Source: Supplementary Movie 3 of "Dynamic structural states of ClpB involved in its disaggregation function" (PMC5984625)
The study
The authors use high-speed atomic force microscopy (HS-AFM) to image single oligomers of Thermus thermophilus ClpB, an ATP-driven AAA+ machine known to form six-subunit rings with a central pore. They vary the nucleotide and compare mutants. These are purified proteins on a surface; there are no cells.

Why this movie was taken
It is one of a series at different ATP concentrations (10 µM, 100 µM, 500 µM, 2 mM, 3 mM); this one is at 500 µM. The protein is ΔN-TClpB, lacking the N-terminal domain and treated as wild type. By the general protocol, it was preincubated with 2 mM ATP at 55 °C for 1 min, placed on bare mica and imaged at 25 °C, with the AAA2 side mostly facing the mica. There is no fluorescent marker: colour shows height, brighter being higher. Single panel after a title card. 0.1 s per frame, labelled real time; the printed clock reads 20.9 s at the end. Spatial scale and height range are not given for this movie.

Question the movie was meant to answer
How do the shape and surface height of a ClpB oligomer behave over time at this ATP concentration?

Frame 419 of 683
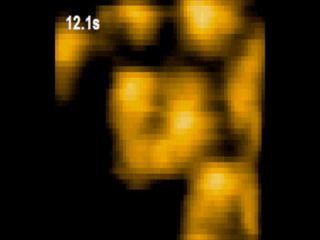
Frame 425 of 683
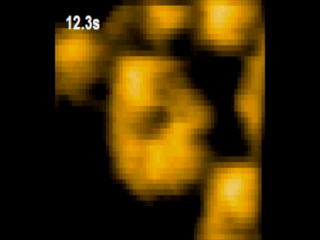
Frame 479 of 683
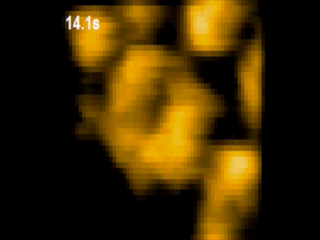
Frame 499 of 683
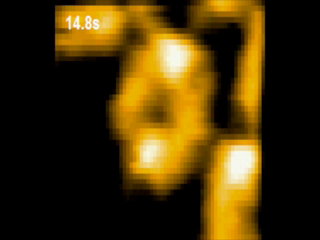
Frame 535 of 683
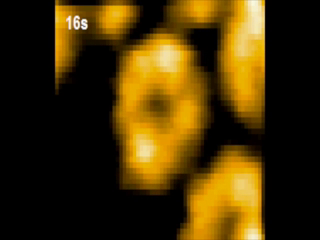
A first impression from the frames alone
The two-peaked axis shifts by about one subunit across a brief opening of the ring. Seen: the upper-left/lower-right arrangement gives way to lower-left alone, with a left rim gap that is closed by 14.4 s, and then to top plus lower-left, which recurs for about 3.9 s. Established: ClpB is a six-subunit AAA+ ring that can hold different nucleotide states in different subunits. Inference: the raised state may be handed to adjacent subunits in both halves through an open intermediate, rather than stepping steadily. Rigid rotation on mica is an equal alternative. Other openings here (about 15.1 and 20.2 s) return to the same axis, so opening is not sufficient for a shift.

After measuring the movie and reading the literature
Protein ring's two high points change position once
In one ring of the protein ClpB the two raised spots moved to new places around the ring as the rim briefly broke, but in most other breaks measured the spots stayed put, and in another recording they moved without a break, so breaking does not look like the cause.

ClpB is a six-subunit ATP-driven ring. In this recording at 500 uM ATP the ring often carries two raised regions on opposite sides, which the authors call a twisted half-spiral. The first reader saw the line joining the peaks change direction near 14.2 s, as the rim briefly opens, and suggested that an open ring lets the raised state pass to neighbouring subunits.

What cannot be tested comes first: no subunit is marked, so passing between subunits and turning of the whole ring cannot be told apart, and nucleotide state is not visible.

The change itself is real, one event in one molecule. The height axis held near 133 degrees before 14.1 s and near 75 degrees from 14.8 to 18.7 s; the top sector shows no overlap between the two periods. The left gap at 14.2-14.3 s is clear. Neighbours brighten at 14.4 s, so the overall brightening is an imaging change, but the rearrangement starts earlier and some sectors rise while others fall. 'One subunit' is not measured: the step is 58 or 38 degrees depending on pixel shape, which is unknown.

The link to opening is weak. Two of 11 usable openings over five movies were followed by a shift of 30 degrees or more, and 1-2 of 7-17 when thresholds vary. That exceeds break-free windows (4 of 609), but those overlap. A nearly complete break at 15.0 s returns to the same axis. In Movie 1 the axis changes through seconds of a nearly round closed ring.

The peaks tend to arrive separately: staggered in 3 of 3 axis changes between lasting states. Here the lag is 0.6 s by standing peak but 0.2 s by half-rise; it is 0.2 s in Movie 1 and 1.1 s in Movie 2. The short lags are close to the filter width. One peak was also absent for about two seconds while its partner stayed. Against this, the 4-8 s profile turned by 95 degrees fits the late one at r = 0.92, so turning on mica remains a serious rival.

The paper already says that the protomers composing a half-spiral are occasionally altered after it disappears and reappears, that protomers move up and down, and that no clear rotary order is seen. Its height-spread traces, including nine at 500 uM, carry no angle. Random opening positions are known for Abo1. I conclude that this is an example of behaviour the source describes; separate arrival of the two peaks is a small, unproved addition.

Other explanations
1) Whole ring turns on mica, about 0.3. For: r = 0.92 after a 95 deg turn (B->C best only 0.71), outline long axis turns too; binding to mica was deliberately moderate; the 0.2 s half-rise lag is near resolution. Against: a standing top peak lags to 14.8 s. A turn plus height change is open.
2) Opening as the hand-over step in both halves (first reader), about 0.05. For: timing at 14.2-14.3 s; 2 of 11 openings shift against 4 of 609 break-free windows, but those overlap and are not independent. Against: 9 of 11 openings keep the axis; the axis change in Movie 1 has no break; in Movie 2 the axis is already about 130 deg before the weak opening at 2.0 s; step not fixed at 60 deg.
3) Contact with or exchange from the mobile particle, about 0.05. For: contact just before the break; the paper reports shuffling (Movies 7-8, not opened). Against: no gain or loss of a subunit could be counted.
4) Tip or gain change as full cause, about 0.05. For: field-wide brightening at 14.4 s. Against: change begins at 14.2 s and sectors move in opposite directions.

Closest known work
Nearest: PMC5984625 (source, opened): states that peak positions change after a half-spiral disappears and reappears, that seams break, and that no clear rotary order is seen. Left as new: only the angles, the order of the two peaks, and the weak link to openings.
PMC6917787 (opened by keyword): HS-AFM of Abo1, ring-opening positions random among subunits. Differs: other protein, usually one lowered subunit, no two-peak axis.
PMC8376356 (opened by keyword): 3D models from these ClpB images, slipping at the seam. Differs: static images, interpolated transitions.
PMC13640644 (only abstract available): Hsp104 interfaces change in a biased stochastic, not rigid rotary, way.
PMC6546751 (not opened, abstract in search): substrate-bound ClpB cryo-EM.

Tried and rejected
Polar analyses with ring radius about 6 px were too small and lost the ring; 8 px used. Square AFM pixels in nm dropped as a safe assumption; title text cannot fix geometry. Mirror matching did not beat rotation for the 4-8 s epoch (0.78 vs 0.92). The 13.4 s 'opening' sits at threshold and is a trough, not a clear break. My own earlier use of a 0.6 s lag as strong evidence against rotation was weakened by the half-rise test (0.2 s). Opening counts are too small for a rate.

